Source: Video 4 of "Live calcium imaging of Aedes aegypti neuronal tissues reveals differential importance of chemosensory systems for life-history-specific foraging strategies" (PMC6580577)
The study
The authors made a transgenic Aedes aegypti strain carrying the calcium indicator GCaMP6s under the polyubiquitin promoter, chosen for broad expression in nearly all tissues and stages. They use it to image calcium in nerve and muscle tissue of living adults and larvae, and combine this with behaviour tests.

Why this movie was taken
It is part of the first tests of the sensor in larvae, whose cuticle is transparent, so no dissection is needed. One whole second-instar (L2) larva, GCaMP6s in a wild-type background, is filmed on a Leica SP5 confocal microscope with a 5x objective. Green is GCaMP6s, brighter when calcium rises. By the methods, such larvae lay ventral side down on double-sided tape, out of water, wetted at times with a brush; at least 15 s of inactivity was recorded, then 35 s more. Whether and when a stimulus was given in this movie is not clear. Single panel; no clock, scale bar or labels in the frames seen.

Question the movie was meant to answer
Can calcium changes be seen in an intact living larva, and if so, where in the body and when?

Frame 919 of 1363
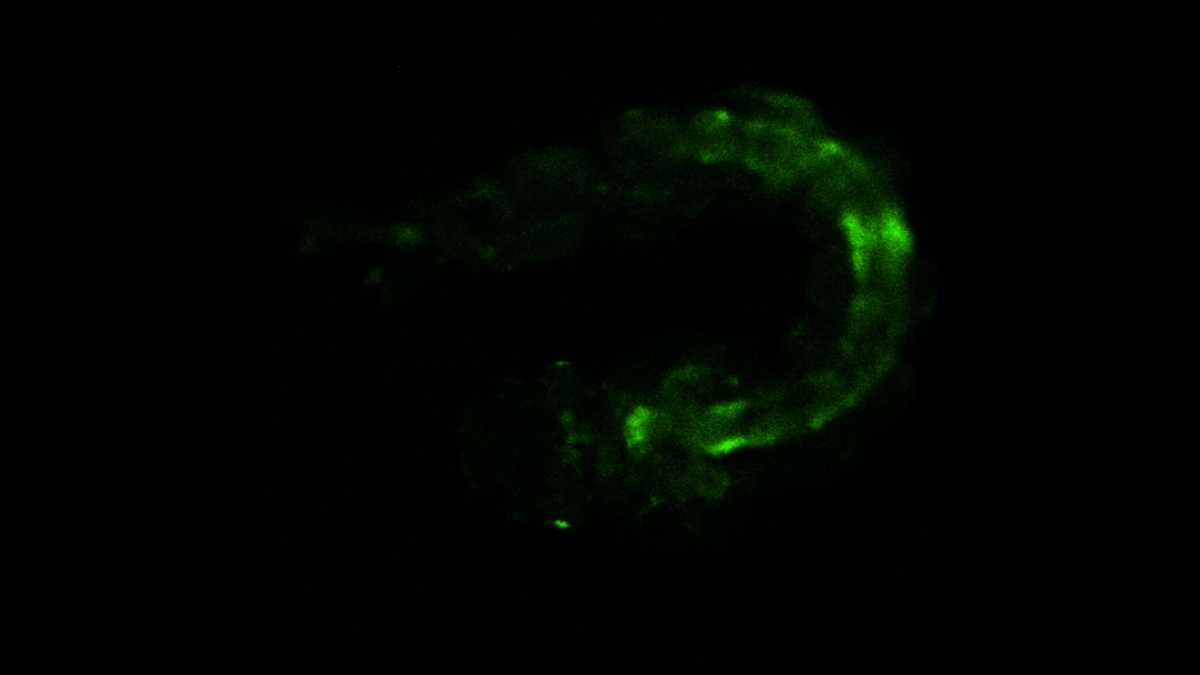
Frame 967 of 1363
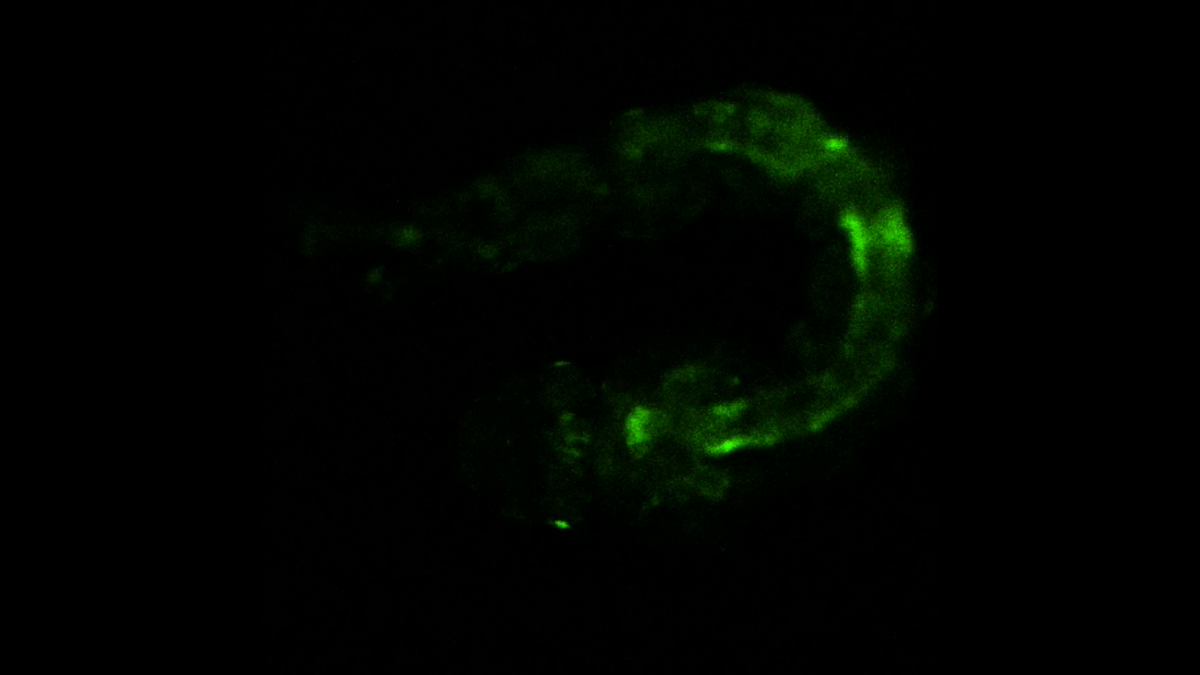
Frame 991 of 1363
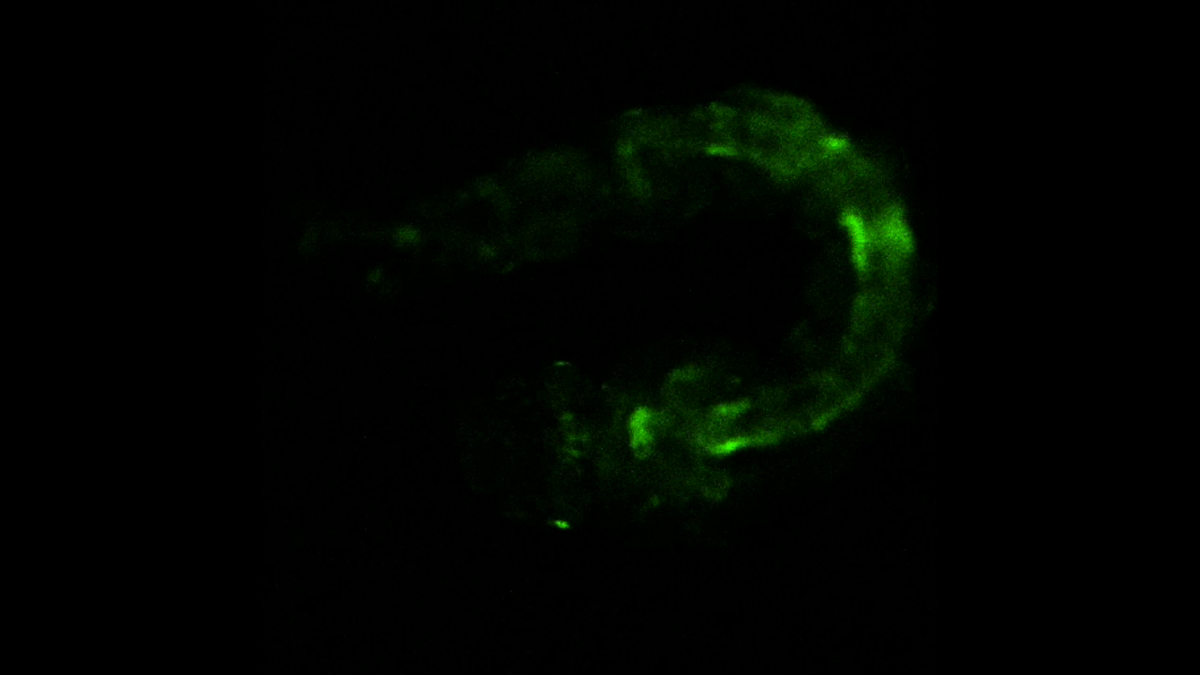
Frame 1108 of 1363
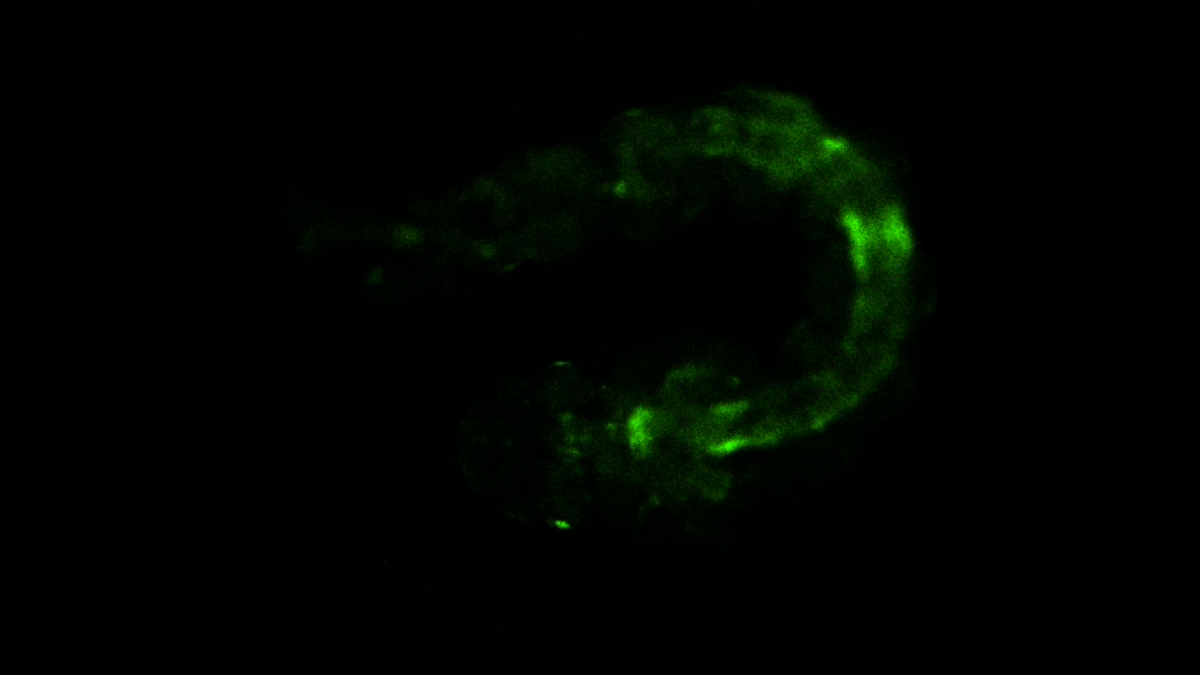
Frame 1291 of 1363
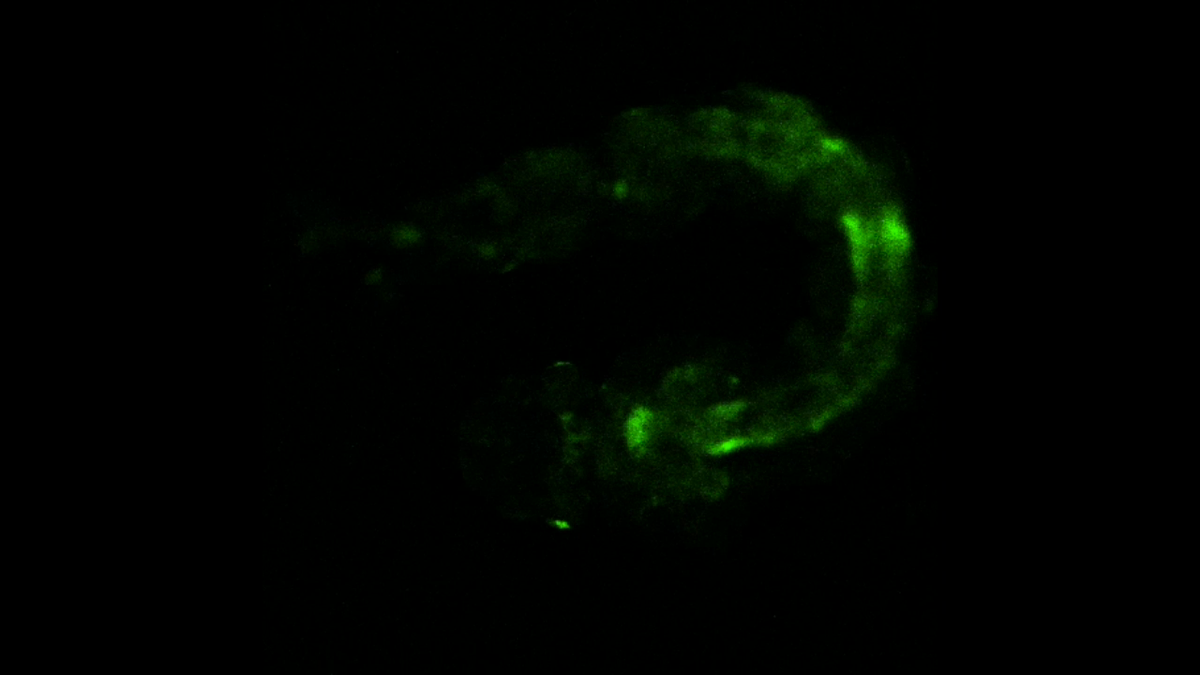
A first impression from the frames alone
A local abdominal sequence ends in a transverse band while the trunk muscles stay quiet. Seen: tissue rearranges near the compact spot (919) and an inner-margin streak forms (967-1003). A band across the body fills from the outer to the inner side (967-1003) and then fades slowly. No head bundle or longitudinal trunk band joins in. The orientation suggests circular muscle, and the location could be near the midgut-hindgut junction (guess). Inference: a visceral contraction or valve closure independent of body-wall motor output, perhaps following the earlier squeeze of the gut.

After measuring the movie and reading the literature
One gut-like wave in a resting mosquito larva
Once, in one resting mosquito larva, a brightening moved tailward along the gut region and ended in a band across the abdomen while the head and body-wall muscles stayed quiet, most likely a wave of gut contraction.

Once in this movie, in one larva, something happens inside the abdomen while the rest of the animal rests. What cannot be tested here comes first: there is no red reference, no z-stack and no tissue stain, so gut muscle and calcium are inferred.

The first reader described local rearrangement, an inner-margin streak and a band filling from outer to inner side. The pixels confirm it. The movie holds about 59 real images. Six of seven measured sites pass a strict threshold during the event, and none do in 18 quiet images. The order is mostly tailward: tube at 919, upper band at 967, lower band at 991, end spot at 1015. The inner streak, at 943, is out of order, and the outer start spot is bright in essentially one image. Head and trunk-wall boxes do not brighten, although they respond strongly in the earlier body contraction. The thorax box rises slightly, where tissue shifts.

Is it calcium or movement? Movement is certainly present: gut regions shift 2-3 pixels while the tail stays put. From 991 on, band brightness follows this displacement closely, |r| 0.95-0.97, and a wide abdominal box shows no significant gain. Both results speak for compression or focus change. On the other side, no in-plane shift of the resting picture reproduces the band, and the band is still bright after the tube's sideways shift has ended. Its decay, 3.9-4.4 images, is compatible with the sensor in body muscle, 3.4-3.8 with wide errors. The end spot never fades, which suggests displaced tissue or a lasting local change.

I hold that this was a single wave of gut contraction, with muscle calcium contributing to the band, at about 65%. The place, near the midgut-hindgut junction, is inferred from body position. Valve closure, independence from nerve output and a link to the earlier contraction are untested. No other movie shows this region.

The paper does not discuss the gut. Its Figure S1D lists a segment-6 region that might include this event; that picture could not be displayed.

Peristalsis by circular and longitudinal gut muscle is established in Aedes larvae (PMC4726579), and sequential gut contraction in living Drosophila larvae is well described (PMC4244571). What is left is one live sensor recording in an intact mosquito larva: expected physiology in a new setting, of modest interest. Optical sections with a red reference would decide it.

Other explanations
1. Gut contraction or displacement whose brightness is only compression or tissue (gut fold, Malpighian tubule) entering the plane: about 25% for the band, and the likelier cause of the end spot. For: |r| 0.95-0.97 with tube displacement, no significant wide-box gain, lasting changes, and plain GFP brightens by compression in Drosophila hindgut (PMC4244571). Against: no in-plane shift reproduces it and it outlasts the tube's y displacement. Out-of-plane motion is not excluded.
2. Transverse or oblique body-wall muscle twitch: about 8%. For: near a segment boundary, muscle-like decay. Against: earlier steps on the tube up to ~100 px forward; no such muscle lights in the whole-body contraction.
3. Noise, drift, bleaching or encoding: under 2%. Against: 0 of 18 quiet images pass the threshold at any of 7 sites; tail region stable.

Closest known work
Nearest, opened: PMC4726579 (passages). Aedes larval gut has circular and longitudinal muscle in midgut, pylorus, ileum and rectum that carries out peristalsis; it cites 5-HT effects on larval midgut motility. Same: species, stage type, expected movement. Differs: fixed staining. Left as new: one live recording, in an intact larva, of a wave with a calcium sensor.
PMC4244571 (passages): live Drosophila larvae contract hindgut then anal sphincter every 38 s; gut followed by GFP, neurons by GCaMP5. Same: sequential tailward gut contraction in an intact fly larva. Differs: species, posterior hindgut, no gut-muscle calcium in the passages read, rhythmic; here 1 event.
PMC2933646 (passages): Drosophila larval midgut peristalsis at an anterior junction controlled by DH31 cells.
PMC12928595 (passages): ring-shaped nerve plexus on the adult Aedes pyloric valve; anatomy only.
PMC8821699 (abstract only): calcium waves in gut muscle of intact zebrafish larvae.
Nine searches returned no calcium imaging of gut muscle in a living mosquito larva; only open papers are indexed.

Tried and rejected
- 'Decay rate proves calcium': weakened, because displacement and brightness relax together.
- 'Net calcium gain in the abdomen': not detectable in a wide box, only locally.
- Global shift of 1.6 px near frame 1006: gut and trunk regions move while the tail does not.
- Earlier copies of the wave in frames 1-451: none.
- A bright point lost elsewhere that became the end spot: none found in plane.
- Head-spot and siphon shift fits were too noisy to use; one script failed.
- Frame interval: 59 images over the 50 s in Methods gives ~0.85 s, but is not certain; rates are given per image.

